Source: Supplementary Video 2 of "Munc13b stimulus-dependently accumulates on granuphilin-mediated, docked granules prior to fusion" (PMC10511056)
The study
The authors ask which Munc13 isoforms act in insulin granule exocytosis in beta cells, using knockdown, knockout and re-expression with live TIRF microscopy, which lights only fluorophores close to the plasma membrane.

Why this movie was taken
It is one of a pair of example movies (Videos 1 and 2) of single granules. The cells are MIN6 mouse beta cells lacking endogenous Munc13b, expressing Insulin-Venus (granule cargo) and Munc13b-Cherry, stimulated with 60 mM KCl. Three panels show the same small region: "All" (merge; insulin green, Munc13b red), "Ins" (Insulin-Venus, grey) and "M13b" (Munc13b-Cherry, grey). In this assay, fusion is scored as a brief flash of Insulin-Venus, as the granule interior is neutralized, followed by a fall as the cargo diffuses away. The original camera pixel is 0.16 µm; the enlargement, frame interval and time of stimulation in this file are not stated.

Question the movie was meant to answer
How do the Insulin-Venus and Munc13b-Cherry signals at individual granules behave over time, and how do they relate to any fusion event?

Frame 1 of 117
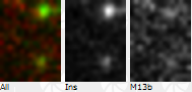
At the base of a MIN6 beta cell, insulin granules lie within the thin TIRF layer just beneath the plasma membrane, where they can fuse and release their cargo. In beta cells generally, depolarization by high KCl opens voltage-gated calcium channels, and the calcium that enters drives SNARE-mediated fusion. Munc13 proteins help prepare the fusion machinery by opening syntaxin for SNARE assembly; their C1 and C2 domains respond to diacylglycerol, calcium and phospholipid, so Munc13b could also be recruited to the membrane by the stimulus itself. Because the endogenous protein is missing, Munc13b-Cherry tests whether this isoform is already at a granule, arrives before fusion, or leaves afterwards.

Two granules clearly hold Insulin-Venus here, one much brighter than the other. A faint tail of cargo signal also reaches from the bright one toward the border of the region, perhaps a dim neighbour. The dimmer granule probably sits deeper, carries less cargo or has a more acidic lumen, which quenches Venus; the brighter one could be closer or less acidic, and a single frame cannot show whether it is already fusing. Munc13b is spread in weak patches across the membrane, with modest enrichment at or slightly beside both granules. That fits some Munc13b already being at these sites, but similar patches lie where there is no granule, so chance overlap remains possible.

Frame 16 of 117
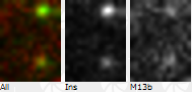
Both granules stay held beneath the plasma membrane without fusing. The bright one's Insulin-Venus flickers around a steady level in one place, with no flash and fall, so its brightness in the first frame was not a fusion in progress. Its faint tail resolves into a separate dim spot at the border of the region, so a third granule probably lies just beside it. Such steadiness suggests docking, probably through tethers or partly assembled SNARE complexes, though whether KCl has been added yet is unknown.

Munc13b keeps reappearing at or just beside both granules, while the patches elsewhere on the membrane change from frame to frame and average out. Over these frames it is therefore truly enriched at both sites, which makes chance overlap unlikely: some Munc13b sits there before any fusion, held there or exchanging with a mobile pool. It is about 1.6 times stronger at the bright granule, whose cargo signal is about 2.4 times stronger, and its fluctuations do not follow the cargo's. This argues against Venus light simply leaking into the Cherry channel, without excluding a small contribution. Munc13b looks somewhat stronger at the dimmer granule at the end, but it has fluctuated there throughout, so recruitment cannot yet be claimed.

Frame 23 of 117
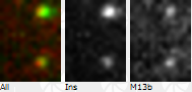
Munc13b is gathering into a compact spot at each granule while both stay unfused. The Munc13b signal was loose and patchy at the start. It tightened briefly at the bright granule, then at the dimmer one, and faded each time. It now stands out at both, having held over the last two frames only at the dimmer granule. The earlier lapses mean this could still be fluctuation, with Munc13b molecules probably binding and leaving. If the spots persist, they would suggest retention by granule-site partners or lipids, or calcium- or diacylglycerol-driven recruitment.

The bright granule's Insulin-Venus dips slightly, then recovers to a somewhat higher level without the fall that would mark cargo release. Small movements in the TIRF field or a modest pH change could do this. The dimmer granule's cargo barely changes as its Munc13b sharpens, so a granule simply moving closer to the membrane is a less likely cause there. Munc13b sits to the same side of both granules, so slight channel misalignment could explain the offset.

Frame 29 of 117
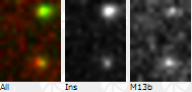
Munc13b now behaves differently at the two granules, and neither has fused. At the dimmer granule it weakens briefly, then stays above the surrounding membrane in every frame, shifting between a broad patch and a compact spot and ending as the strongest Munc13b signal in the region. At the bright granule the spot seen in the last note is lost almost at once, stays weak and diffuse, and only partly returns, so it was transient there.

This persistence strengthens the case for Munc13b being retained at the dimmer granule, probably by molecules exchanging with the membrane pool while local partners or lipids hold some in place. A calcium- or diacylglycerol-driven rise remains possible, but the final peak is a single frame. The dimmer granule's Insulin-Venus only flickers, with no matching rise, so Munc13b can accumulate without immediate fusion. The bright granule keeps its cargo despite having less Munc13b, although its Insulin-Venus looks near display saturation, which could hide small changes.

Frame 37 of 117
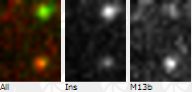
Munc13b keeps accumulating at the dimmer granule, while at the bright granule it still comes and goes; neither granule fuses. At the dimmer site Munc13b stands far above the surrounding membrane in every frame and reaches about two and a half times its level at the start of the movie. It passes through broad and elongated shapes and forms two very strong compact spots, one two frames before the end and one in the last frame. The earlier peak was therefore part of a sustained rise, so net recruitment and retention by local lipids or release-site partners are now more likely than chance encounters. A calcium- or diacylglycerol-driven rise is plausible, but the time of stimulation is unknown. The granule's Insulin-Venus is only modestly brighter than before and falls back by the end, just as Munc13b peaks again. A granule moving closer to the membrane could explain a small part of the rise, not most of it.

At the bright granule Munc13b nearly disappears, returns sharply for about three frames, then weakens, consistent with short-lived binding. Its Insulin-Venus ends modestly lower, without a preceding flash, and a faint shoulder beside it comes and goes. Slight granule movement, a neighbouring granule or bleaching could explain this better than cargo release.

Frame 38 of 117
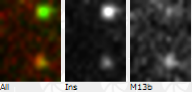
Munc13b loosens at the dimmer granule but does not leave, and neither granule has released its cargo. The very strong Munc13b spot of the previous frame drops clearly within one frame and becomes broader, with a faint extension to one side, yet it is still the strongest Munc13b signal in the region. Some molecules have probably unbound or spread into the adjacent membrane while others stay held at the site. One noisy frame cannot separate that from ordinary fluctuation, so the earlier peak should not be read as a lasting step in recruitment. The granule's Insulin-Venus hardly changes, so the Munc13b loss is not tied to fusion or to the granule withdrawing.

The bright granule's Insulin-Venus recovers, which makes bleaching or cargo release a poor explanation for its earlier dip; small movements in the TIRF field or a pH change fit better. Munc13b there is only a weak spot. This brightening could be the start of a flash, but it resembles earlier levels, and only a following fall would indicate fusion.

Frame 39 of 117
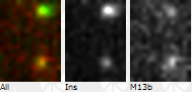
Neither granule has fused. At the bright granule, the recovery of Insulin-Venus in the last note was not the start of a flash, because its core is now slightly weaker, with no sudden rise and no collapse. Its cargo signal stretches to one side as the faint shoulder strengthens. A second granule lying close by, or the granule shifting on its tethers, probably explains this better than cargo escaping, which should spread out and fade. If the shoulder separates or the core keeps falling, that would decide between them.

Munc13b returns as a moderate spot over the bright granule's main body rather than its shoulder, another of its short visits so far. At the dimmer granule Munc13b tightens again into a strong core with ragged edges, so the loosening seen one frame ago was fluctuation around a retained pool. There it now sits almost directly over the cargo, so fixed channel misalignment cannot fully explain the earlier offset; movement or noise must contribute.

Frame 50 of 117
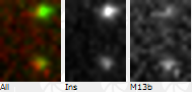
Both granules stay docked and unfused while Munc13b at the dimmer one repeatedly gathers and loosens. There Munc13b tightens into a compact, very strong spot, spreads within about two frames into a weak, broad patch, then regathers and ends as an irregular cluster with a small satellite. A second strong peak that collapses just as quickly suggests a retained pool whose molecules bind, leave and rebind around the site, rather than stepwise build-up toward fusion; noise probably adds to the changing shapes. The cargo is slightly dim at the peak and recovers as Munc13b spreads, but this is within its usual flicker. It does argue against the whole granule moving closer to the membrane as the cause of the peak.

The bright granule's shoulder fades without separating and its core does not fall, which favours small movements on its tethers over cargo escape. Munc13b remains weakly visible there in most frames, so "short visits" probably understated a low, fluctuating association.

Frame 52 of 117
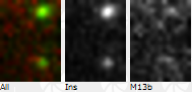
The dimmer granule loses most of its Munc13b within one frame yet stays docked and keeps its cargo. Munc13b first holds as a broad, strong cluster over the cargo while the small satellite disappears, then drops to a faint arc along one edge, little brighter than patches elsewhere on the membrane. Insulin-Venus neither flashes nor falls and looks slightly more compact, so this loss does not reflect fusion or the granule withdrawing from the TIRF layer. Many molecules have probably unbound or dispersed together, although noise could exaggerate a single-frame drop. If Munc13b regathers here, the site itself is probably what persists; if not, the "retained pool" of earlier notes was less stable than it seemed.

At the bright granule Munc13b sharpens for one frame into a compact spot, then weakens, with the cargo nearly unchanged. The two granules' Munc13b peaks therefore do not require, or immediately trigger, cargo release.

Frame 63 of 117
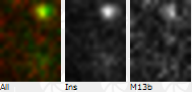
The dimmer granule fuses and releases its insulin, the first cargo release in this region. Its Insulin-Venus rises over frames 59–60 to its brightest level of the movie so far, about 30% above its usual core level, as expected if the acidic lumen is neutralized when the pore opens. The core then falls to about half its usual level within two frames. In frame 63 a broad cloud of Insulin-Venus spreads around the site while the core is almost gone. The summed signal over the area is then about 1.8 times its pre-flash value, although the bright granule does not brighten and the Munc13b background does not change. A granule withdrawing from the TIRF layer would only lose signal, so spreading, unquenched cargo is the better explanation. The flash alone is modest; the cloud makes the case. The short lag before the cloud could mean a pore that was narrow at first, but this is a guess.

Munc13b at this granule regathers after its sudden loss, fluctuating below its earlier plateau and forming a compact spot two frames before the flash peak. At the peak it is weaker but still enriched, and it falls close to the level of the surrounding membrane as the cargo leaves. Munc13b was therefore on this granule before and at fusion, after a long accumulation, and disperses with release. In insulin-secreting cells Munc18 and syntaxin are likewise lost rapidly from the release site during fusion [PMC13452794].

The bright granule stays docked. Its side shoulder grows into a lobe, then weakens, while Munc13b strengthens over the main body without release.

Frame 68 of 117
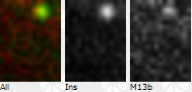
The fused granule's cargo finishes spreading away, and its Munc13b cluster has gone with it. The broad Insulin-Venus cloud is still spread across the membrane around the site in the first frame, with almost no core left, then clears within another frame or two as insulin diffuses into the medium. Nothing reappears at the site, as expected after full release rather than a brief wobble out of the TIRF layer. Munc13b there is down to scattered patches like those on the rest of the membrane. Its loss fits disassembly of the release site at fusion: the docked granule, or partners and lipids that came with it, probably held Munc13b in place.

The bright granule stays docked. Its Insulin-Venus brightens for one frame just as Munc13b there weakens, then returns to near its earlier level and ends slightly dimmer, without collapsing. Munc13b regathers within a frame or two and ends as a broad spot along one side of the cargo, consistent with repeated binding and unbinding while the granule remains intact.

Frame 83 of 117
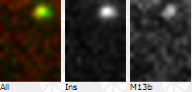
The bright granule stays docked and unfused, and Munc13b slowly builds up on it. Its Insulin-Venus rises early above the slightly dim level of the last note and mostly stays high, with single-frame dips that recover at once, so this is not the flash and fall of fusion. The granule has probably settled closer to the membrane, or its lumen has become slightly less acidic; near-saturated display could hide further change.

Munc13b is enriched there in every frame, moderate and often diffuse at first, then stronger over the second half. It briefly sharpens into a compact, strong spot over the cargo and, after one weak frame, returns as a broad, clear patch. Averaged over several frames it ends higher than at any earlier time at this granule, although the cargo is no brighter than before. Channel leakage or the granule simply moving closer therefore does not explain the rise, and net binding at the site is more likely.

The fused granule's site stays empty of cargo and its Munc13b does not regather, which supports Munc13b needing a docked granule to hold it there. Small Munc13b spots appear briefly on granule-free membrane, so brief clustering alone does not mark a docked granule.

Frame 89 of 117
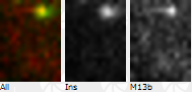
Munc13b continues to build up at the remaining bright granule while its cargo signal weakens unevenly, but the granule has not clearly fused. The late cluster from the last note loosens into an uneven patch yet stays clearly enriched. Munc13b then condenses over about four frames into a compact core, ending as strong as any seen at this granule. This rise is more gradual than the earlier single-frame peaks and continues the slow increase of the previous interval, which suggests net binding or tighter clustering of molecules at the release site, though it could still reverse.

Insulin-Venus starts high, then dips and recovers in alternate frames before its largest drop in the last frame, while a faint shoulder strengthens to one side. Because the two signals end moving in opposite directions, neither channel leakage nor the granule approaching the membrane explains the Munc13b rise. The drop could be tilting or slight withdrawal, as in earlier dips, or the start of slow cargo loss; no distinct flash precedes it and no cloud surrounds it, and only a continued fall would favour loss. The thin Munc13b streak beside the granule is probably noise, since a similar one appeared on granule-free membrane.

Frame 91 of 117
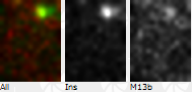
The bright granule regains its Insulin-Venus over two frames, so the drop in the last note was not the start of cargo loss. Its core ends compact and near display saturation, while the side shoulder extends as a dim lobe. The granule has probably tilted or settled back toward the membrane. A rise like this could also open a fusion flash, but earlier recoveries looked the same, and only a quick fall with spreading cargo would support fusion.

Munc13b does the reverse: its strong compact core collapses within one frame to a faint, broad patch, then partly regathers as a moderate spot on the granule. The build-up in the last note therefore did not lead to stable retention, and clustered molecules probably dispersed or unbound while a few stayed. Because Munc13b falls as cargo brightens, the granule leaving the TIRF layer cannot explain the loss. The streak beside the granule vanishes at once, as expected of noise; the faint Munc13b ring nearby, with no cargo inside it, is probably noise too.

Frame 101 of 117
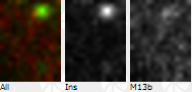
The bright granule stays docked and keeps its cargo, so the Insulin-Venus recovery in the last note was not a fusion flash. Its core dims slightly twice and recovers each time, with no rapid fall or spreading cloud. The side shoulder fades, returns for about two frames, then weakens, leaving a compact, round signal. This fits a granule shifting on its tethers, although a neighbouring granule moving in and out of the TIRF layer could also produce the shoulder.

Munc13b stays moderately enriched there without rebuilding its earlier strong core. It varies between moderate spots and broad patches, then ends as a weak, uneven cluster while the cargo stays bright. Lower occupancy with molecules binding and leaving is probable, and docking evidently does not need a strong Munc13b cluster.

The Munc13b ring vanishes at once, as noise would. A very faint Insulin-Venus patch appears in most of these frames at the site where the dimmer granule fused. It has only about a tenth of that granule's signal and no Munc13b gathers with it. Because it recurs in the same place, a granule hovering at the deep edge of the TIRF layer above the used site is a reasonable guess; late cargo leftover is less likely, since the site was empty in between.

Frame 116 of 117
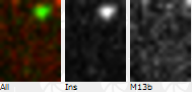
The remaining granule stays docked and unfused almost to the end of the movie, and its Munc13b falls to the lowest level seen there. Its Insulin-Venus core dims slightly and recovers, while the shoulder returns and the outline changes from elongated to round to broadly uneven. There is no collapse or spreading cloud, so movement on its tethers, or a close neighbour, still explains this better than cargo release.

Munc13b passes through a loose patch into one compact, moderate spot over the cargo, then weakens within about two frames, ending as a small weak spot at the granule's edge. Averaged over these frames it is little more than half its earlier peak level, while the general membrane signal holds steady, so bleaching is a poor explanation and net unbinding is more likely. Munc13b has thus built up and declined here without cargo loss, so accumulation alone is not sufficient for fusion; a missing trigger or incomplete priming is possible. A strong Munc13b spot at the border of the region has no visible granule within view, though one could lie outside it.

The faint Insulin-Venus patch at the used fusion site persists until about frame 110, shifting slightly, then disappears without brightening. If it was a granule probing the site, it did not visibly dock.

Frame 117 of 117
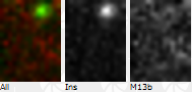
The remaining granule ends the movie still docked, with no clear fusion. Its Insulin-Venus becomes somewhat dimmer, smaller and rounder within one frame, with a soft rim but no preceding flash. Earlier dips of this kind recovered, so a small shift on its tethers is likely, though no later frame can rule out the start of slow loss. Munc13b changes from a small edge spot to a broad, weak patch over the granule, no stronger than patches on granule-free membrane. The strong spot at the region's border fades too, so it was probably another brief cluster or noise.

Over the whole movie, Munc13b accumulates on docked granules, with strong frame-to-frame fluctuation, but the outcome differs. The dimmer granule gathered the most Munc13b, kept part of it up to its flash, and lost it as the cargo spread away. The bright granule gained less, later, and lost it again with its cargo intact. Accumulation before fusion fits a priming role, but two granules cannot show whether Munc13b is needed for fusion.

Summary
Docked insulin granules wait beneath the plasma membrane for SNARE-mediated, calcium-triggered fusion, and Munc13 proteins are known from other work to help assemble that machinery. Times are frame numbers because the frame interval is unknown. Two granules begin docked, one bright and one dim, with modest Munc13b at both (frames 1–16). Munc13b then accumulates at the dimmer granule, rising from about frame 20 to a fluctuating plateau around two and a half times its starting level (frames 30–50), and declines from about frame 50. This granule fuses: its Insulin-Venus flashes modestly (frames 59–60), its core collapses, and a broad cloud of cargo spreads at frames 63–64 and clears by about frame 66. Munc13b, still enriched at the flash, disperses as the cargo leaves. The brighter granule stays docked to frame 117; its Munc13b builds slowly to a maximum near frame 89, then falls to its lowest level, without lasting cargo loss. Munc13b probably exchanges between a membrane pool and binding partners or lipids at docked granules.

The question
The movie answers this for one fusion event. Munc13b is already on the docked granule, accumulates before fusion while Insulin-Venus barely changes, is past its peak but still present at the flash, and is lost with cargo release. The spreading cloud, with summed Insulin-Venus about 1.8 times the pre-flash value, separates fusion from undocking. The flash is small, so the exact frame of pore opening is uncertain. Accumulation does not by itself trigger release, since the brighter granule keeps its cargo. Nor does it look essential in every case: in Video 1 of the pair, a granule flashes and vanishes at the same frames with only weak Munc13b that does not build up. Neither movie shows whether Munc13b is required.

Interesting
1. Munc13b builds up on the dimmer granule well before it fuses and starts to fall before the flash (frames 20–60). This could be priming, with some molecules leaving once SNAREs are assembled. In INS1 cells Munc13 is recruited slowly after docking, during priming [PMC5451232]. I am sure of the build-up, less so of the reason for the decline. Aligning many fusions, and using C1- or C2-domain mutants, could test it.

2. Munc13b disperses with the cargo and does not regather at the fused site (frames 61–117). The docked granule, or lipids and partners with it, may hold Munc13b in place; syntaxin and Munc18 also leave the release site at fusion [PMC13452794]. Confidence is moderate, from one event here. Imaging syntaxin, RIM or a diacylglycerol sensor through many fusions would test this.

3. A very faint Insulin-Venus patch sits at the used fusion site in frames 92–110, then disappears. A granule may have approached the same site without docking. Confidence is low, because the signal is only about a tenth of the lost granule's. Longer recordings with a deeper evanescent field could show whether sites are reused.

